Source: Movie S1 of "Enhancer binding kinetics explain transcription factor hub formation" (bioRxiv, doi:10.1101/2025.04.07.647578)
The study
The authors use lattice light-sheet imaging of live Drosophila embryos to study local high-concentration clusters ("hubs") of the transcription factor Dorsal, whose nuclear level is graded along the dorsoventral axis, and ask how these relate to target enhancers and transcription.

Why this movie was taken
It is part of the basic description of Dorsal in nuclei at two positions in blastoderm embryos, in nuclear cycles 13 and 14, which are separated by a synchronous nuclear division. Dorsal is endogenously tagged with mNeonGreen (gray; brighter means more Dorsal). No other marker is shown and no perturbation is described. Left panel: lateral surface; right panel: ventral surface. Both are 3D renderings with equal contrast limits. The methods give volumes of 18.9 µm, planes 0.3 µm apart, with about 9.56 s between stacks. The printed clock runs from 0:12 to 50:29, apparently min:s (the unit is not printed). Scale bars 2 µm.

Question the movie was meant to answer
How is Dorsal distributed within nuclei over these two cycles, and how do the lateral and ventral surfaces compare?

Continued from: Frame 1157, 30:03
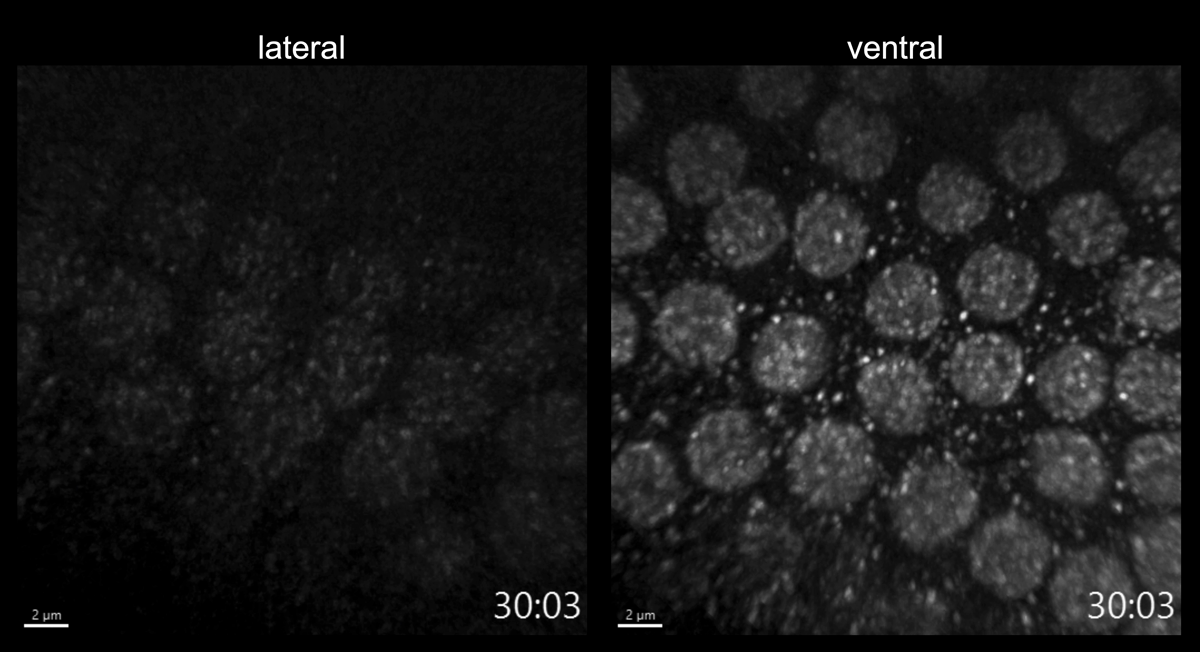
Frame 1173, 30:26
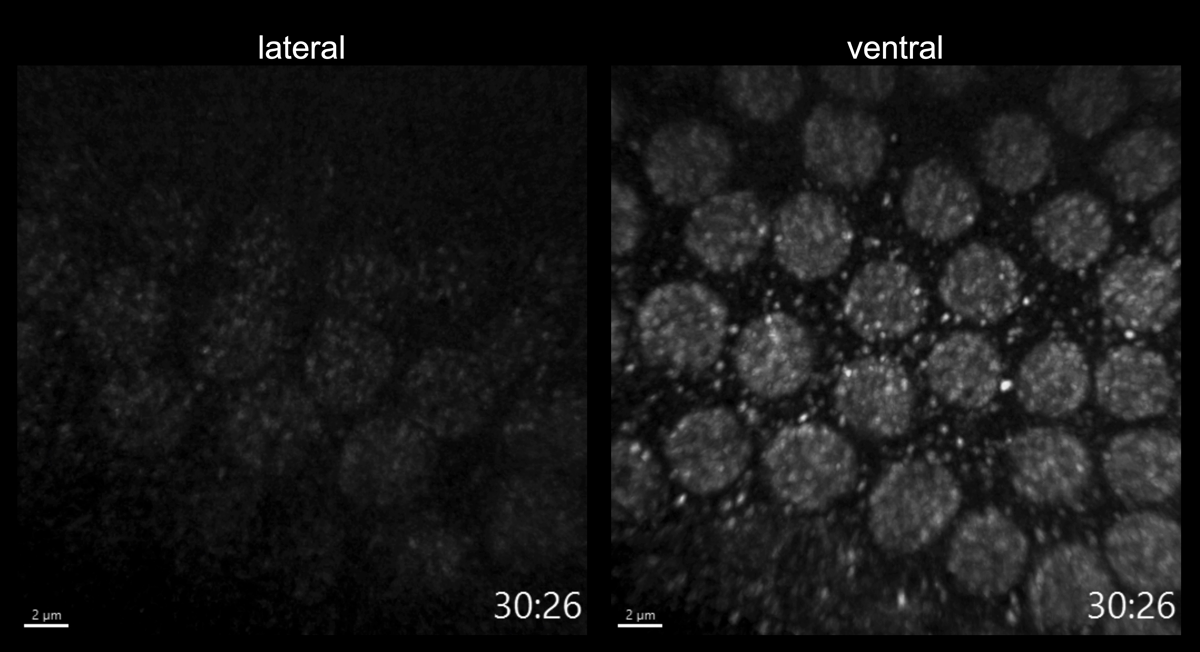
Ventral nuclei seem to be leaving the fast-loading phase. They widen only slightly, from about 3.5 to 3.6 µm, and their Dorsal concentration holds or dips a little, so import now at best roughly matches growth, though 23 seconds is too short to call this a plateau.

Dorsal foci inside them keep rearranging. Several of the strong interior foci at 30:03 can no longer be picked out by 30:26, leaving a finer mottling. Brief Dorsal assembly and dispersal would do this, as would foci rotating or leaving focus, so clusters are not simply becoming steadily more distinct. Some brighter specks persist along nuclear edges and are probably cytoplasmic puncta lying against or over the nuclei.

The ventral nuclei shift together by about 0.5 to 1 µm, and a very bright punctum travels with its neighbours. This more even motion fits whole-cortex flow or embryo drift, and gives less support to active respacing than the last interval.

Lateral nuclei remain dim and finely speckled, without clear change.

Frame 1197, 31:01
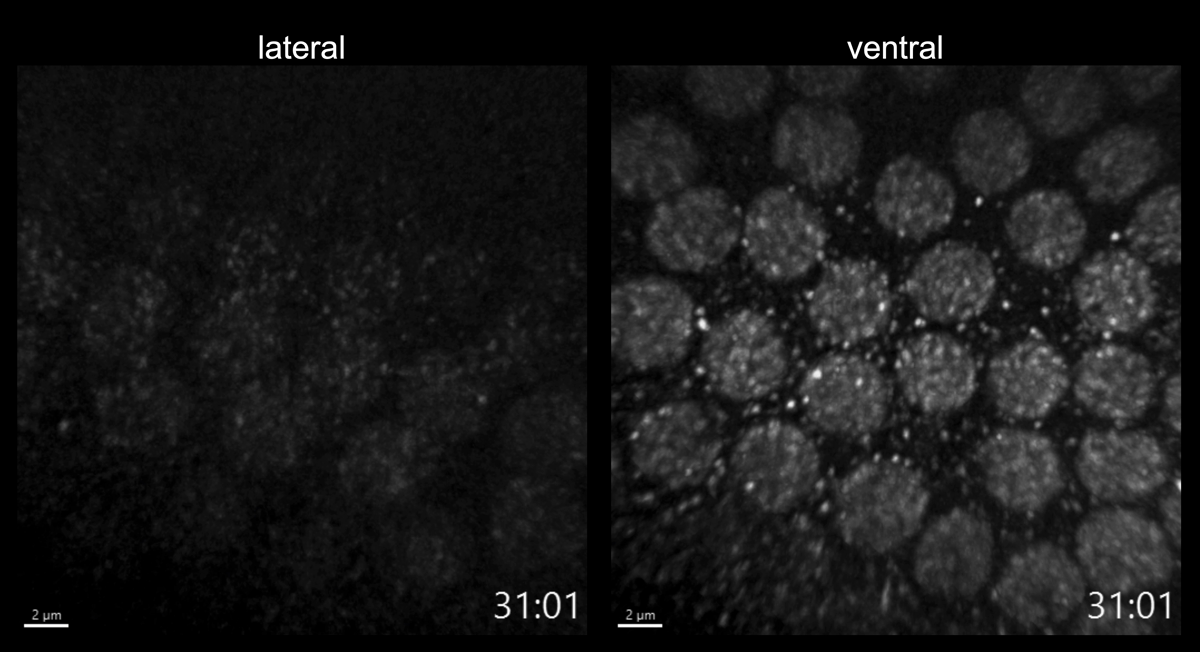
Ventral nuclei have settled into slow growth, with Dorsal import roughly matching it. The well-framed ones widen only slightly, from about 3.6 to 3.7 µm, and keep similar brightness, so total Dorsal is probably still creeping up. This supports the end of fast loading, although the interval remains short. Fine Dorsal foci stay numerous but their pattern keeps changing, with none growing into a large, stable body; rapid hub turnover would do this, as would nuclear rotation or a shift in depth.

The ventral nuclei keep moving the same way, mostly by 1.1 to 1.6 µm, with little change in their arrangement. Shared cortical flow or embryo drift therefore explains this better than respacing. The very bright punctum that had travelled with its neighbours is still beside them at 30:50 but gone by 31:01, without those nuclei brightening. It probably moved out of depth, rather than releasing Dorsal for import.

Lateral nuclei stay dim and finely speckled; their outlines fade and flicker, with no clear new release.

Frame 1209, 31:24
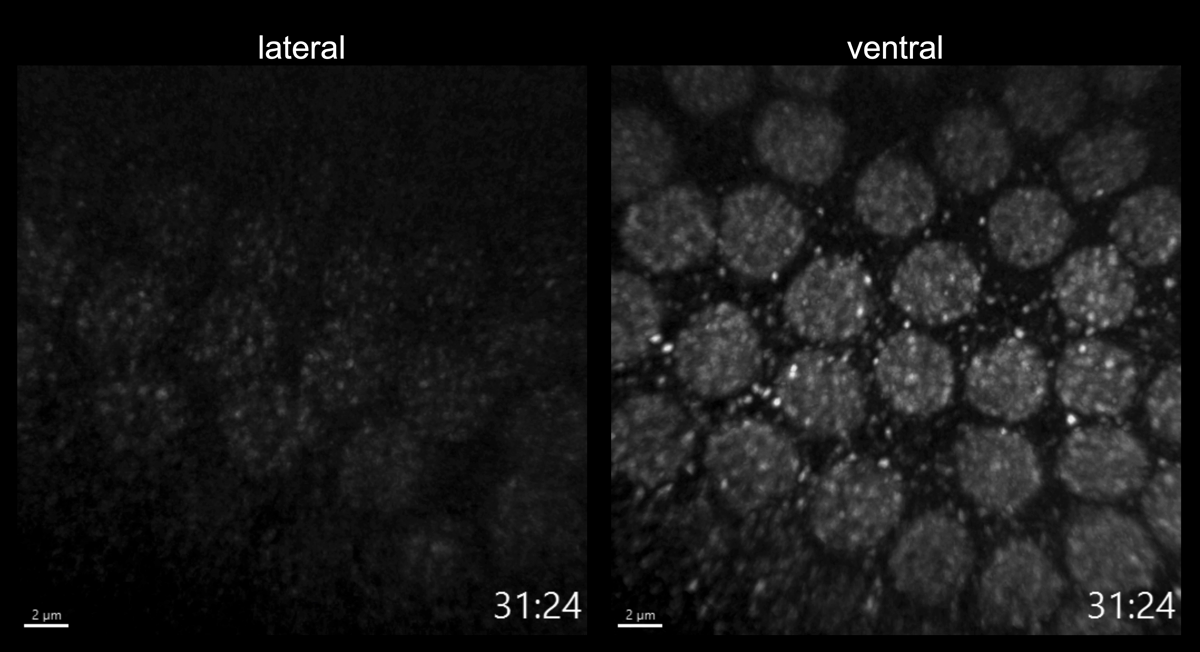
Ventral nuclei remain in slow growth with Dorsal import roughly balanced: the well-framed ones widen by 0.1 µm at most, to about 3.7 to 3.8 µm, and brightness holds. This extends the apparent plateau, although growth this small is near measurement error.

Their Dorsal foci look softer at 31:13 and more distinct by 31:24, with a few brighter ones inside the central nuclei. Because this sharpening is no larger than earlier frame-to-frame changes, it more likely reflects turnover, rotation or depth than a new step in clustering. One very bright spot instead keeps its place near the edge of its nucleus throughout. It is probably a cytoplasmic punctum against or over the envelope, but a longer-lived nuclear assembly cannot be excluded.

The ventral nuclei keep shifting the same way by about 0.7 to 1.3 µm, without rearranging, consistent with continuing cortical flow or embryo drift.

Lateral nuclei remain dim, but several recover slightly clearer foci and outlines, so their recent fading was probably fluctuation rather than Dorsal release.

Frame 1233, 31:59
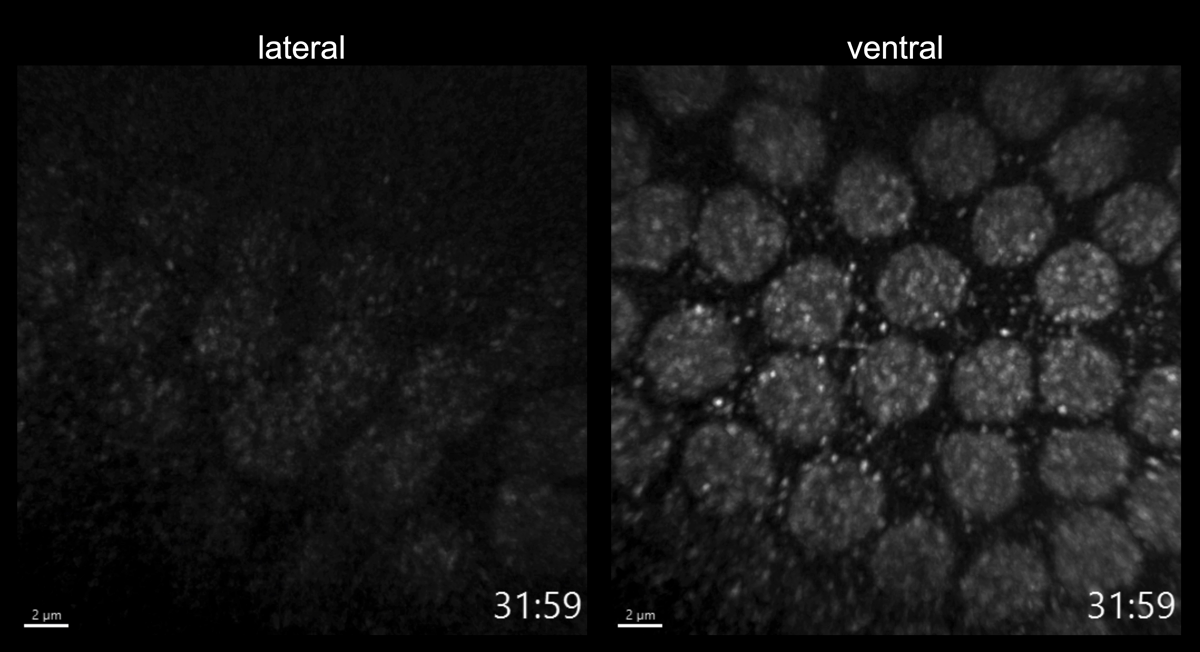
Ventral nuclei are still growing slowly, with Dorsal import matching that growth at best. The well-framed ones widen from about 3.75 to 3.9 µm, roughly a tenth more volume if spherical, while their signal dips by about a twentieth. Total Dorsal is therefore steady or creeping up, and concentration has hardly changed for about 90 seconds.

The Dorsal foci rearrange again. One central-right nucleus shows strong foci around dark gaps at 31:36, then returns to even mottling by 31:59. The view at 31:47 repeats the one at 31:36, so it adds nothing about how long foci last; the strong foci were captured once and were gone at the next new view. Brief Dorsal assembly would do this, as would rotation or a change in depth. The bright spot at one nucleus's edge keeps its place but dims by 31:59, which weakens the case for a long-lived nuclear assembly without settling its identity.

Ventral nuclei continue their shared shift, mostly by 0.6 to 1.1 µm, without rearranging. Lateral nuclei stay dim and speckled, with no clear change.

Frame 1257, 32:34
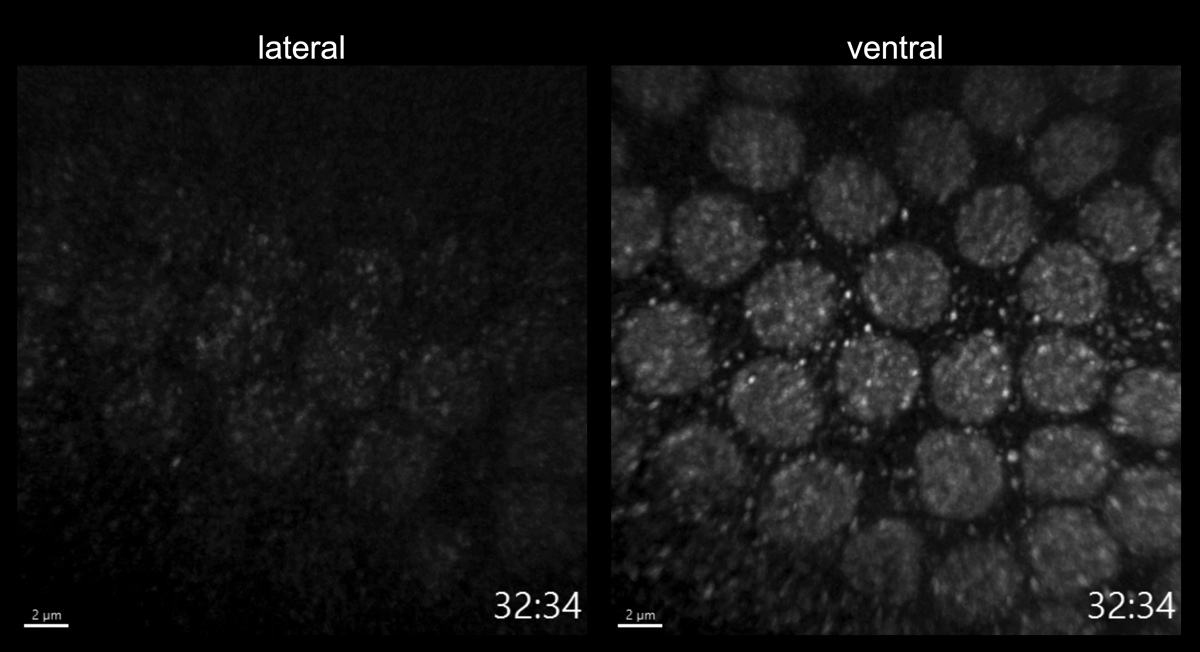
Ventral nuclei have nearly stopped widening, and their Dorsal concentration slips only slightly. The well-framed ones stay at about 3.9 µm, with at most a few per cent more volume if spherical. Import at best keeps pace, and slight dimming over two minutes of slow growth need not mean Dorsal is leaving.

Dorsal foci keep turning over or leaving focus. One central nucleus shows strong foci around dark gaps at 32:11 but only fine mottling by 32:22, while a neighbour's foci stand out more by 32:34. Against this, two bright spots near one ventral nucleus's edge keep nearly the same spacing and place; one fades at 32:11 and returns. A transient dimming, like the one I noted last time, is thus weak evidence against a long-lived assembly, though cytoplasmic puncta pressed against the envelope remain likelier.

Ventral nuclei continue their shared shift of about 0.6 to 1.4 µm. Lateral nuclei stay dim and speckled, without clear change.

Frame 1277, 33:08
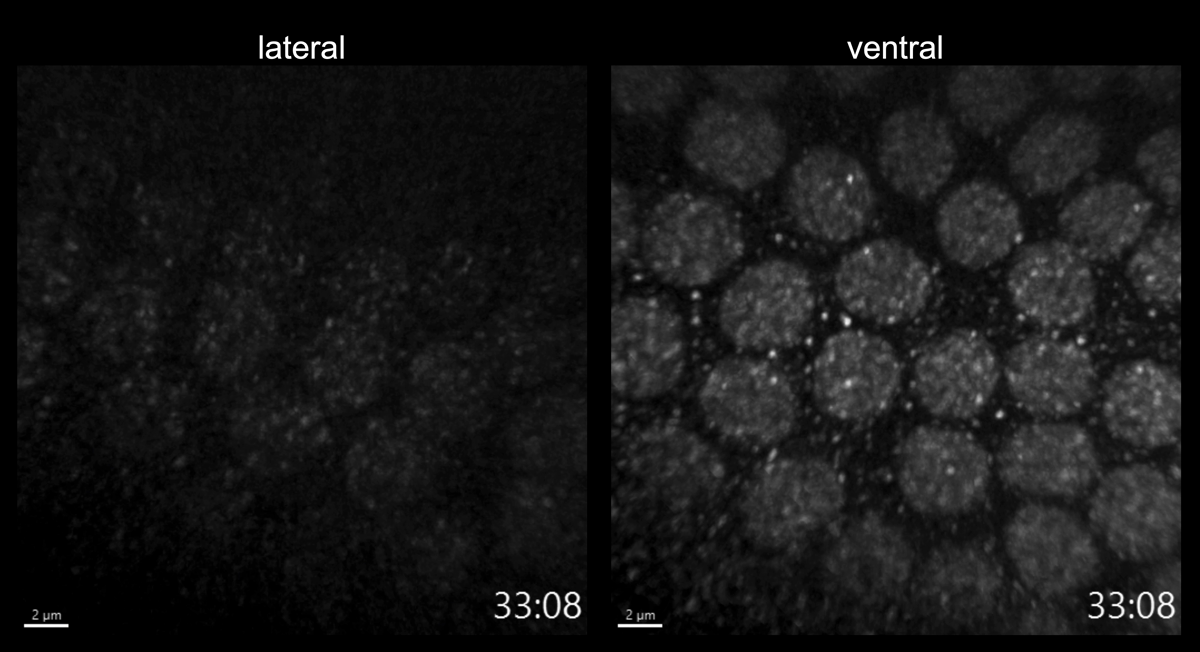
Ventral nuclei remain in slow growth, and growth is gradually diluting their Dorsal. The well-framed ones widen by about 0.1 µm, to roughly 4.0 to 4.2 µm, and their signal slips again. Small losses have added up: since 30:26 their volume has grown by nearly half if spherical, while signal above the cytoplasm has fallen by about a sixth. Total Dorsal has therefore risen only modestly, so import is no longer keeping pace with growth.

Most fine Dorsal foci still change from view to view, but a few bright spots last longer. One near the middle of a central nucleus keeps nearly the same place for about 30 seconds and is strongest at 32:57; another in a neighbouring nucleus appears by 32:45 and stays on the same side. Fast hub turnover may therefore not describe every assembly. These could be longer-lived hubs, but cytoplasmic puncta above or below the nuclei are also possible in this rendering. The edge spot I had been following dims again by 33:08.

Ventral nuclei shift together by about 0.5 to 1.2 µm, slightly unevenly, and a very bright cytoplasmic punctum again travels with its neighbours. Lateral nuclei stay dim and flickering, without clear change.

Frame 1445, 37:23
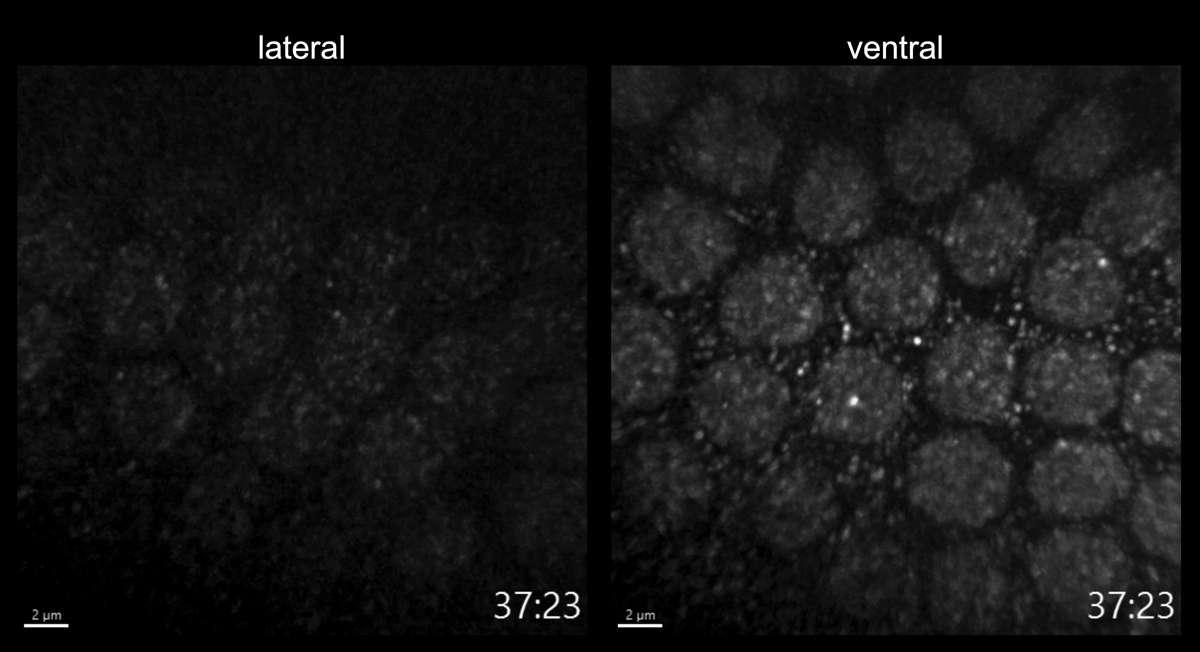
The ventral nuclei are still in cycle-14 interphase and swelling, while their Dorsal concentration keeps falling. The same nuclei widen from about 4.0 to 4.2 µm, roughly a fifth more volume if spherical, while their signal above the cytoplasm drops by about a quarter. Dilution could therefore explain most of the fall, with a little net export, bleaching or depth change for the rest. Cycle 13 showed the same growth-with-dimming phase. Foci dim roughly in step with the diffuse pool, so Dorsal remains about as clustered as before.

A bright spot near the middle of one central nucleus comes and goes at nearly the same place over four minutes, fading around 36:02 and strongest at 37:23. If it is one object, it is no short-lived hub; because it rivals the brightest cytoplasmic puncta, a punctum over the nucleus remains likely.

The shared ventral shift stalls by about 34:29, and many nuclei then move back by about 0.7 µm. This further reversal fits known collective post-mitotic motion (PMC3813724) better than steady embryo drift. Lateral nuclei stay dim and finely speckled, without clear change.

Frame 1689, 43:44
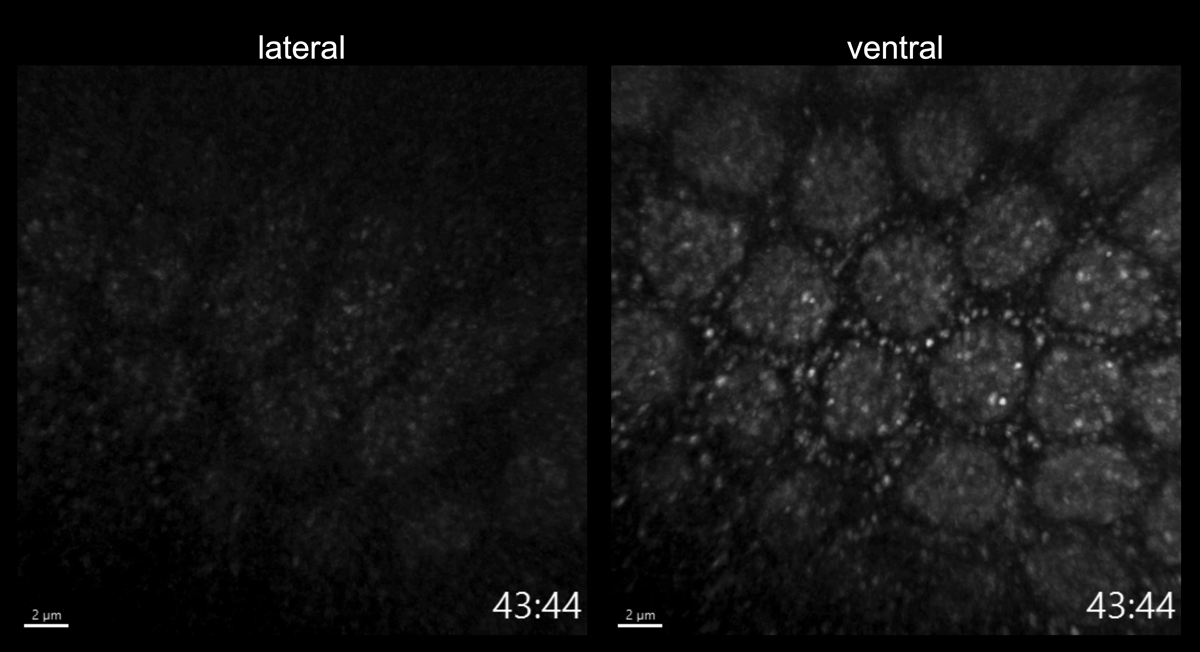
The ventral nuclei are still in cycle-14 interphase, and both their growth and the fall in Dorsal concentration have nearly stopped. Most clear ones change width little, from about 4.2 to 4.4 µm, and some become more oval. Diffuse Dorsal reaches its lowest level around 39 to 40 minutes and is then within about a twentieth of its 37:23 value at 43:44, so import and export are probably close to balance. The small dimming is no more than this slight growth would cause by dilution. Foci persist and rearrange, and stand out somewhat more than at 37:23, so clustering continues without visible coarsening.

The bright spot over one central nucleus is gone by 38:20 and does not return in these views. Similarly bright spots appear over other nuclei, including a close pair at 43:44. This favours mobile cytoplasmic puncta crossing above or below nuclei over a long-lived hub, and such puncta may also raise the apparent focus contrast.

Ventral puncta again line the gaps around several nuclei, most clearly by 43:44. They may mark early cellularisation furrows, although no membrane label confirms this. Nuclei now shift unevenly, some about 1 µm while others barely move, so the earlier collective flow has largely settled. Lateral nuclei remain dim and finely speckled.

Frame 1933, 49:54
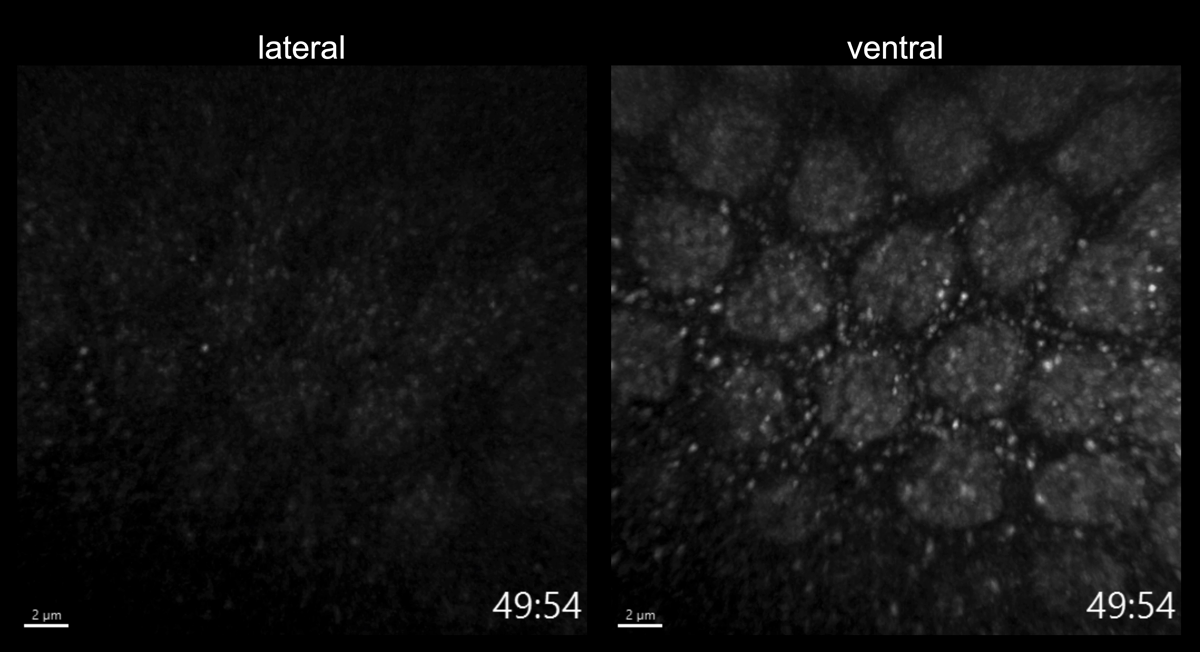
The ventral nuclei are holding in a prolonged cycle-14 interphase. Recognisable nuclei are now about 22 minutes old, slightly beyond the roughly 20 minutes their predecessors lasted, while lateral nuclei have gone about 30 minutes against roughly 14. This fits the known lengthening of cycle 14, when mitosis is blocked and cells form.

Most clear ventral nuclei stay about 4.3 to 4.5 µm wide, and their Dorsal signal holds without further decline. A steady level over six minutes implies that import and export are balanced, and that bleaching is slow or being offset. Cycle-14 nuclei are known to elongate inward, which this surface view could miss, so total content could still be rising. Fine Dorsal foci keep changing without coarsening.

The close bright pair over one central nucleus is gone by 44:42, supporting mobile cytoplasmic puncta. Puncta stay between nuclei but regroup without forming a steady network, so the furrow reading remains tentative. Neighbouring nuclei briefly abut around 45:40, then separate: local jostling rather than collective flow.

Lateral nuclei are fainter still but several remain recognisable at about 4 µm wide, with foci against a very weak diffuse pool. Further Dorsal loss, bleaching or depth could explain the slow dimming; the persisting outlines show they have not entered mitosis.

